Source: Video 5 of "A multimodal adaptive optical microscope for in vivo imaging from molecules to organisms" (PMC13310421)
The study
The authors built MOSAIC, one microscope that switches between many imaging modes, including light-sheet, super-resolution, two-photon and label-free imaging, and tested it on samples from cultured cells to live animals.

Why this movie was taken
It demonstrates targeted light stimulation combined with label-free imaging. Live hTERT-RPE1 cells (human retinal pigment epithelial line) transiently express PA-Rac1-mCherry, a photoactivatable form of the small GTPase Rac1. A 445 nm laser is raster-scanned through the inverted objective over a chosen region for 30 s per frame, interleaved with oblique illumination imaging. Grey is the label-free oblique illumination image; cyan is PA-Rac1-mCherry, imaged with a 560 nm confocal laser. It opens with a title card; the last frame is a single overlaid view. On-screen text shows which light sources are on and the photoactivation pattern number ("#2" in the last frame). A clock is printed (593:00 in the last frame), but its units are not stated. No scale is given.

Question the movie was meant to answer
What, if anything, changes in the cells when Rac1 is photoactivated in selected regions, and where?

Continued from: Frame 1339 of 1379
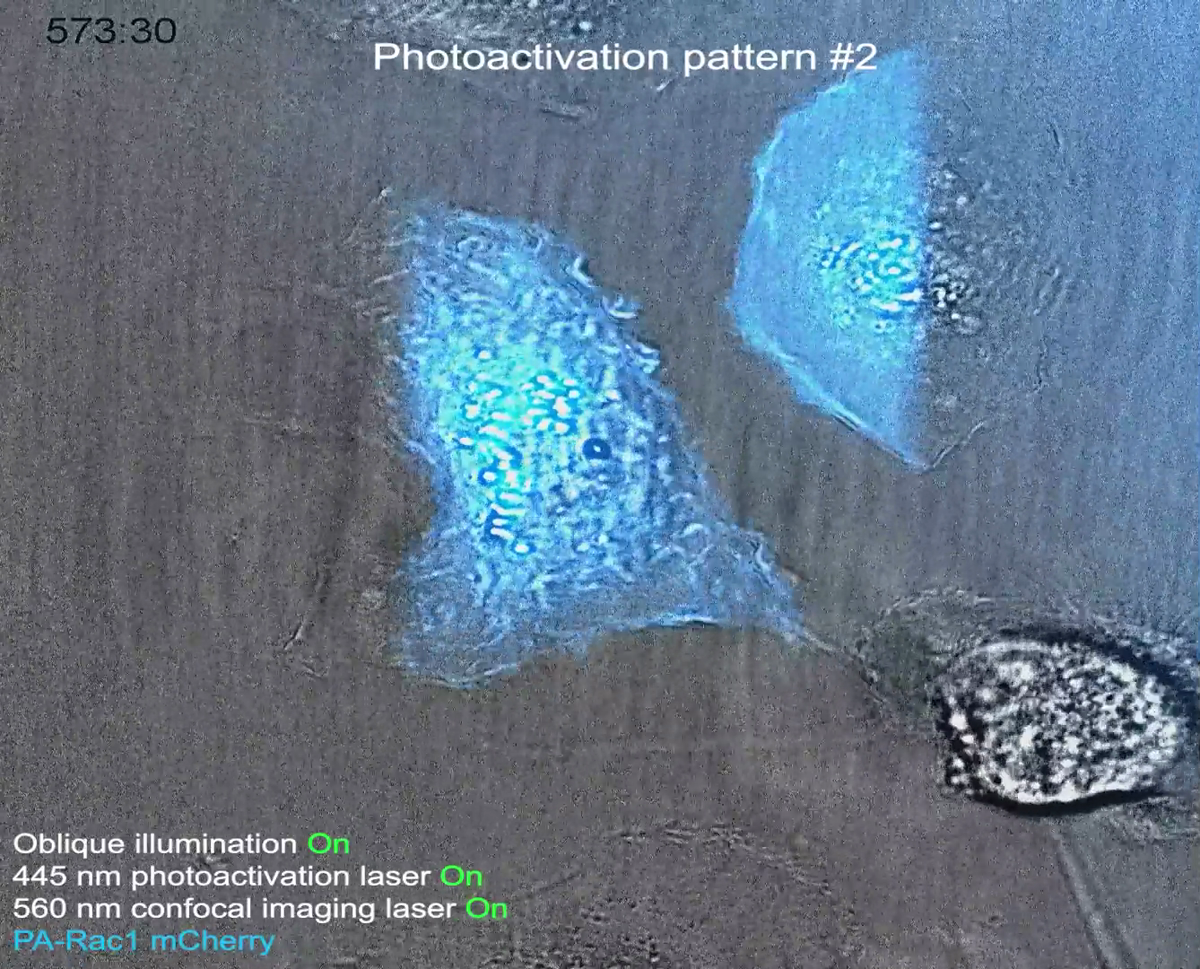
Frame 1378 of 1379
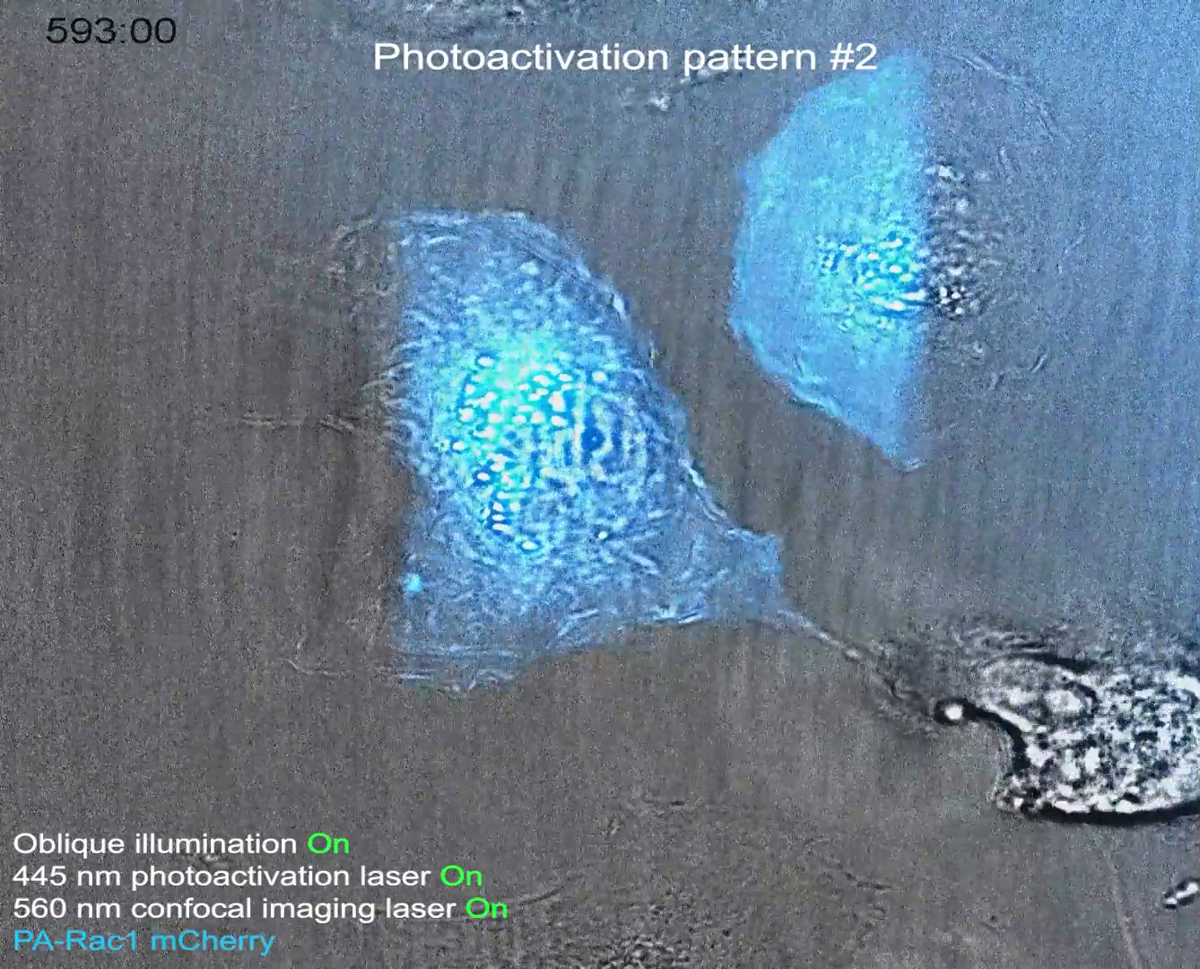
The left cell reverses its rear retraction a second time. The notch deepens to about a fifth of the cell's width near 580:00, then protrusion refills it from 584:00, and by 593:00 cytoplasm again nearly reaches the scan limit, with folds beyond it at the upper left. As in the shallower episode around 521:00, the corners probably stayed attached while contractility pulled in the margin between them, then membrane re-extended. Active Rac1 near this border, diffusing PA-Rac1 or endogenous Rac1 could all drive that, so light does not dictate a single front.

The tether has not broken; it is distinct at 579:30–587:00. As the refractile cell moves right, its lower flank recedes while a knobbed projection remains on the tether side by 590:00, probably held by the tether or residual adhesion. Its lamella moves from above to the upper left and back above, so it is no longer strictly circling.

The upper right cell still does not advance. Overall, photoactivation most consistently accompanies local ruffling; directed travel depends on additional factors, probably adhesion and contractility.

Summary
Blue light opens the LOV2 domain of PA-Rac1, freeing Rac1 to drive WAVE- and Arp2/3-dependent actin assembly at nearby membrane. These intermediates are known from other work; the movie shows only their likely results. Clock times fit minutes. Under pattern #1 (from 09:00), the left cell's targeted edge ruffled and domed outward by 65:00, while vacuoles, probably macropinosomes, dotted the lit cytoplasm. Ruffling waned in the light, dropped further after switch-off (about 101:00), and the dome stayed. Other edges ruffled strongly by 191:00–198:30. Under pattern #2 (on by 200:00), the left cell raised thick folds on the newly lit flank by 201:30, peaking near 209:00 with a burst of vacuoles, then settled to milder ruffling; its tip barely advanced. After lasting contact with the refractile cell from about 353:00, it released most of its rear and moved into the lit half by 393:30. It then stayed there, tethered, while its rear margin indented and refilled twice (about 521:00 and 580:00). The upper right cell ruffled but made little net advance.

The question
Partly answered. Photoactivation is followed by ruffling and probable macropinocytosis at or near lit edges, most clearly in the left cell: frames 151–322 for pattern #1, with a drop at switch-off near frame 394, and most sharply frames 592–616, where folding on the newly lit flank rose about fivefold within ten minutes. Similar PA-Rac1 ruffling is known in RPE1 cells (PMC8042924), and protrusion follows a moved light spot in PC-3 cells (PMC4029798). Outward movement was less dependable. The left cell domed early, but later moved only after contact (frames 898–997), and the upper right cell hardly advanced. Unlit edges also ruffled, so control is incomplete. There is no view before stimulation, only two cells can be followed, and no cell is a clean light-only control. mCherry shows the construct within the 560 nm scan, not where Rac1 is active.

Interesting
First, the left cell changed from ruffling in place to moving its body after touching its neighbour (353:00–393:30). Contact may supply traction, or the neighbour, itself joined by a strand to a departing cell, may have pulled. Confidence in the sequence is high, but in the cause low, from one event. Repeated staged contacts with traction force microscopy, with and without light or myosin inhibitor, would test it.

Second, the refractile cell's lamella circled its body in one direction for several laps, reaching the right side at about 62:00, 96:00, 144:00, 177:00 and 203:00, with 445 nm on or off. It had reversed near 42:00, and swept the other way again after meeting another cell. This could be an excitable actin wave with delayed inhibition. Confidence is high for the circling, low for the mechanism, since laps ranged from 26 to 48 minutes. Actin and Rac1 biosensors in isolated, unilluminated cells, with Arp2/3 inhibition, would test it.

Third, ruffling in the left cell was strongest soon after each light pattern was first seen and weakened while light continued, yet the dome outlasted switch-off (101:00–198:30). Rac1 output may adapt while adhesion stores shape. Confidence is moderate for both observations, low for the mechanisms; the first pattern's true onset is not shown. Imaging paxillin and a Rac1 biosensor through repeated switching, then perturbing adhesions, would test it.

